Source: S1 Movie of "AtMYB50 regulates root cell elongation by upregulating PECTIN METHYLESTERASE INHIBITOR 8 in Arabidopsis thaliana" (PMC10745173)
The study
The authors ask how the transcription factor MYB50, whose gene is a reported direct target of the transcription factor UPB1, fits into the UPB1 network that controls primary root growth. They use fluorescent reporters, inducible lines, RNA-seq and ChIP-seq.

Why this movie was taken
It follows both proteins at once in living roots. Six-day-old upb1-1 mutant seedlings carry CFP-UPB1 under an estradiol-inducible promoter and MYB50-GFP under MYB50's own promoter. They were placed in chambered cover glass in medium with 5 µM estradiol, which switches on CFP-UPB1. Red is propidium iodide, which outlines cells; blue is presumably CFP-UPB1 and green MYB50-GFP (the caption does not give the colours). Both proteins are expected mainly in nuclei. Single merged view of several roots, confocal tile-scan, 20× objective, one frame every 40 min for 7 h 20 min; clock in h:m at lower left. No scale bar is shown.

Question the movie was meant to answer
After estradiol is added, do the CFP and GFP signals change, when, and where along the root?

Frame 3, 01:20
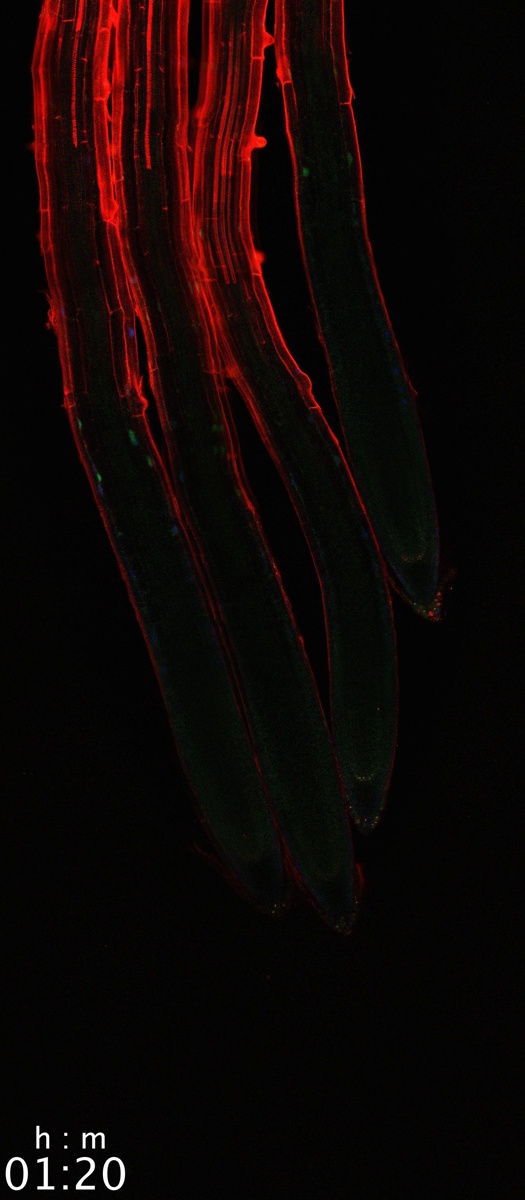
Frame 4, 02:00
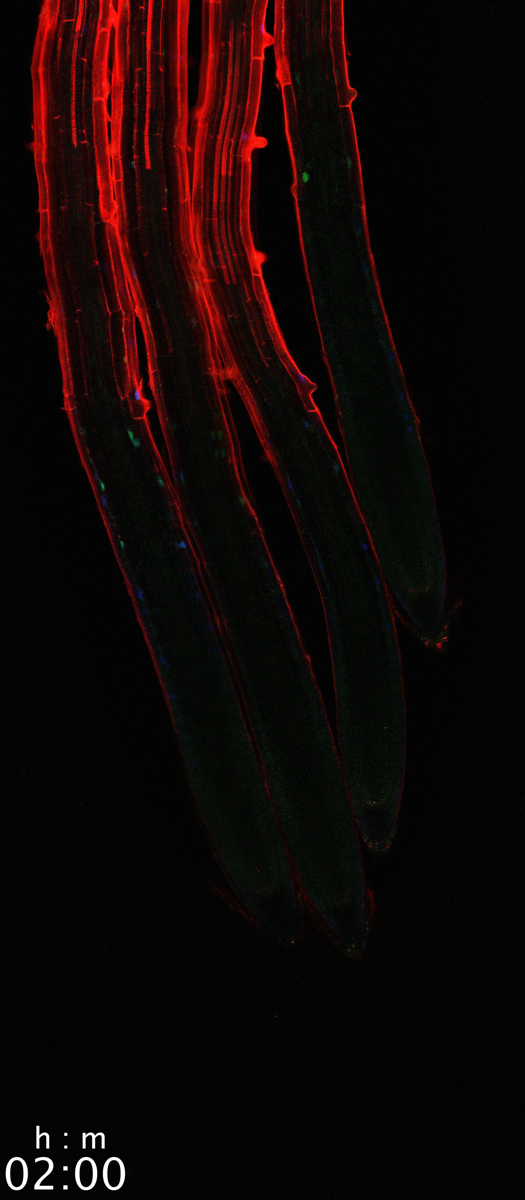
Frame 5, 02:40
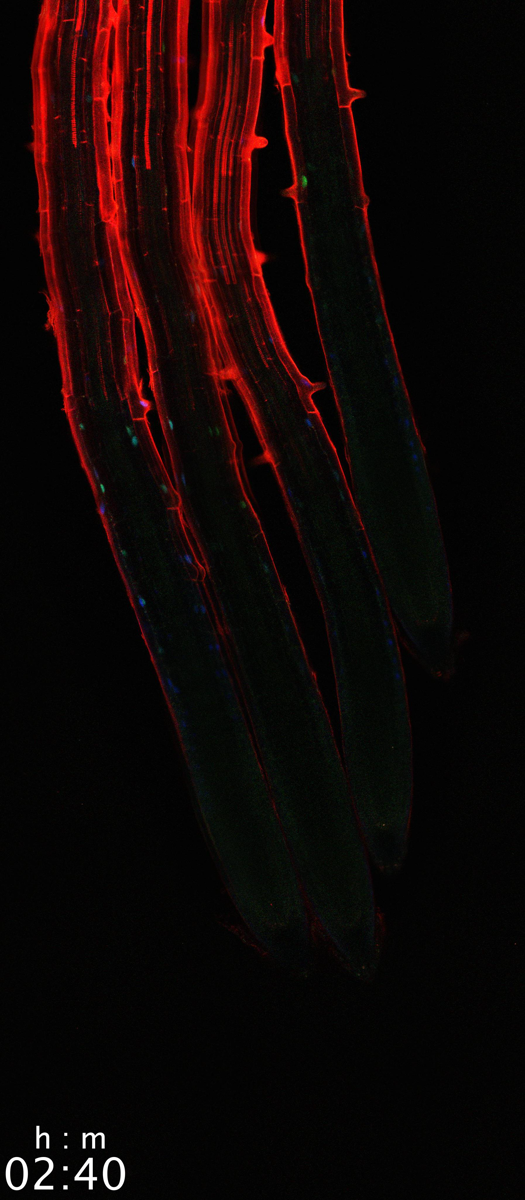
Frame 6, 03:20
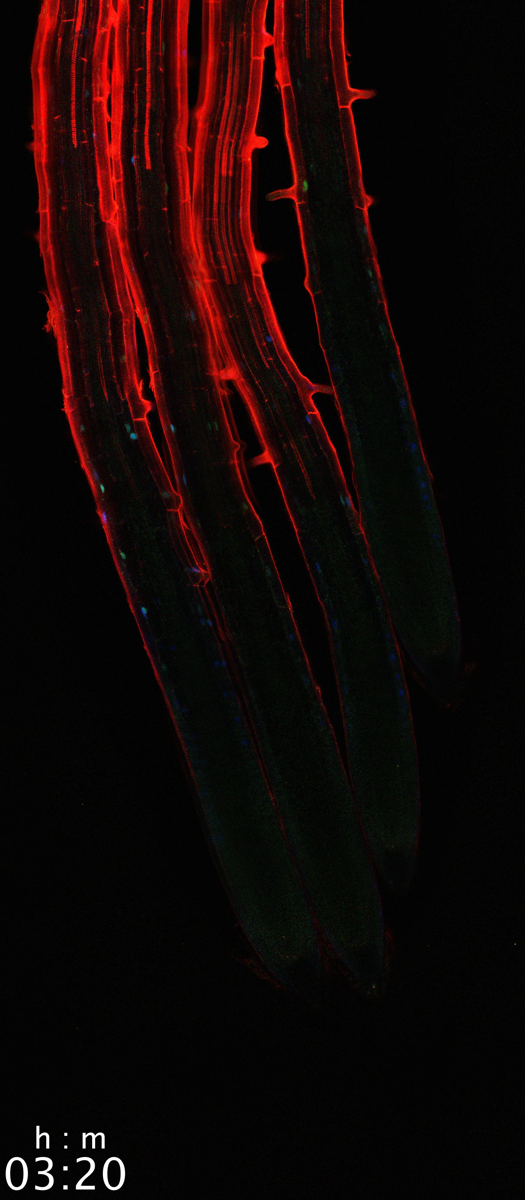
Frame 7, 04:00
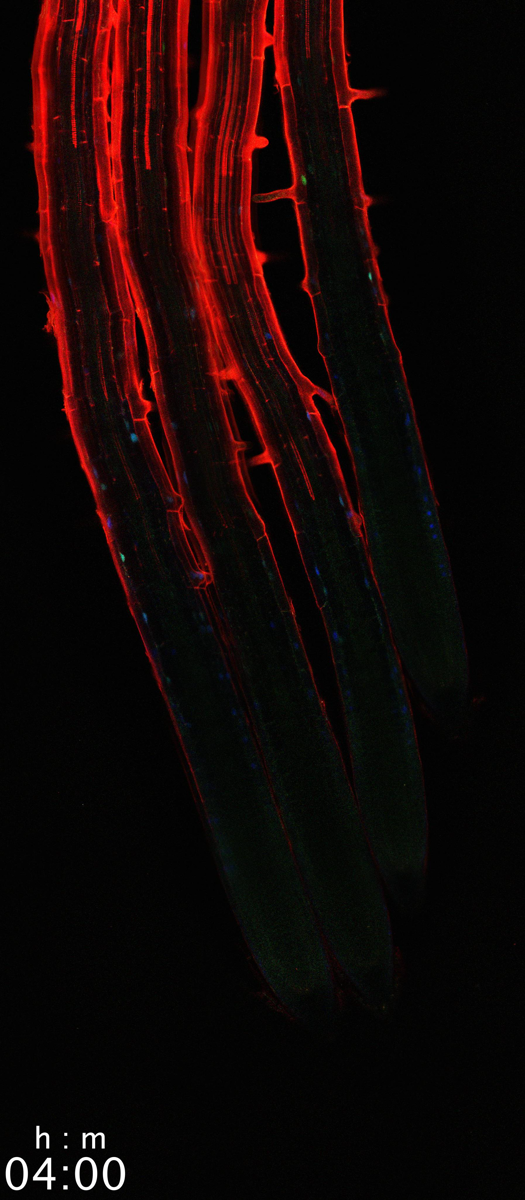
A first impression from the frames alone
Individual nuclei pass from MYB50-rich to UPB1-rich, with MYB50 appearing first. Seen: nuclei beside the leftmost root's hair bulge are GFP-dominated at 01:20-02:00, mixed at 02:40-04:00 and CFP-dominated from about 04:40. The rightmost root's GFP-rich nucleus is lost by 06:00. Inference: a defocus would lower both signals, so a changing GFP/CFP ratio in one nucleus suggests a real exchange of the two proteins. This fits UPB1 lowering MYB50 better than UPB1 switching it on. Intrinsic decline of MYB50 with age, or faster GFP bleaching, would give the same sequence. The close packing of the nuclei also leaves some risk of identity swaps.

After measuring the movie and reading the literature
Few root nuclei trade MYB50 for UPB1
After UPB1 is switched on, 2 of 8 hand-tracked root nuclei, and the one nucleus in the paper's second movie, clearly lose MYB50 while keeping UPB1; the source paper already filmed and plotted this, and the nucleus first singled out is really two neighbouring nuclei.

What could not be tested comes first. There is no solvent movie, constitutive nuclear GFP, z-stack of this tile-scan or mutant UPB1, so cause and mechanism rest on the authors' data, not on these pixels.

The exchange exists but is less common here than first claimed. Requiring a nucleus to start green, end blue, and lose at least 40% of its GFP while keeping its CFP, 2 of 8 hand-tracked nuclei pass. Both lie on the leftmost root's inner flank: the upper nucleus of the pair by the hair bulge, and a third one tipward. S2 Movie's single nucleus passes too, and holds under a second segmentation: GFP 137 to 37, CFP 13 to 71, though it dips and rebounds on the way.

The example the first reader described joins two touching nuclei. The lower, which supplies the blue ending, gains GFP from 56 to 93 while CFP climbs from 46 to 115. Its colour shift is UPB1 gain, and its final fade takes both colours together. The rightmost bright nucleus also loses both together and is not a switch. A dim neighbour changes ratio with no GFP loss.

Automated linking gives falling ratios in 15 of 17 GFP-bright tracks, but rising CFP alone produces that. Only 4 of 17 lose GFP while CFP holds; three repeat hand-tracked nuclei and one is probably a swap.

Repression by UPB1 remains the best explanation, mainly on the authors' evidence: GFP falls to about 40% with estradiol against about 75% without, in four nuclei, and MYB50 mRNA falls on induction. Normal change with age is a serious rival for the tile-scan, since MYB50 mRNA varies strongly along the root and these cells mature while filmed. That MYB50 comes first is partly design, because CFP waits for estradiol.

The paper reports the exchange in text, Fig 2B, Fig 2C and S2 Movie, and its sharpest-slice method answers the focus problem seen here. Searches found nothing closer.

Left over: 4 of 8 nuclei gain GFP while CFP is present or rising. This could mean UPB1 limits MYB50's duration more than its onset, but focus drift and overlap explain it as easily. Z-stacks of late-entering cells with and without estradiol would decide.

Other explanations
(a) Identity swap: shown for the featured pair in that two nuclei exist; about 85% that it explains the described green-to-blue sequence. Cannot explain S2 Movie if the authors' selection followed one nucleus.
(b) Focus or nuclear movement: about 85% for R1's loss and N1's frame 11 drop (both channels fall together); probable for N4. Does not explain N2 or N3 over the frames where B holds while G falls.
(c) CFP gain without MYB50 loss: fits N1 and the dim cortical-layer nucleus, 2 of the 4 ratio-crossing tracks. Rejected for N2, N3 and S2 Movie.
(d) Normal decline of MYB50 with cell age, plus bleaching: about 35% for N2 and N3, about 20% for S2 and Fig 2. For: S7 Fig shows MYB50 mRNA varying strongly along the root, 6.3 in section 7, 1.4 in section 8, 3.8 in section 11 (read from plot), and these cells mature while filmed. Against: the no-estradiol nuclei keep about 75%.
(e) Crosstalk: under 5%; bounded at about 0.15-0.28.

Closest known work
PMC10745173 (opened, passages): the source and nearest paper. Same line, same exchange in single nuclei, plotted with a no-estradiol control; differs by 40x z-stacks every 20 min. What is left as new: only the heterogeneity in the tile-scan (2 of 8 strict), itself open to focus and overlap.
PMC8110921 (opened, passages): review, UPB1 represses peroxidases; no MYB50 passage returned.
PMC7360063 (opened, passages): UPB1 represses peroxidase reporters; no MYB50 imaging in passages read.
PMC5818008 (opened, passages): GTL1/DF1 repress RSL4; RSL4-GFP rises before hair initiation and falls as hairs finish; no two-colour nuclear time course in passages read.

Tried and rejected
One nucleus at the hair bulge: rejected, two. R1 as a switch: rejected. N4 and the dim cortical-layer nucleus as GFP decline: withdrawn after the strict test. '15 of 17 tracks' as evidence of MYB50 loss: withdrawn; only 4 of 17 lose GFP while CFP holds, 3 of them already hand-tracked and 1 a probable swap. Track at (334,623) as CFP-then-GFP: rejected, separate nuclei side by side. Haze as bleaching control: weak.

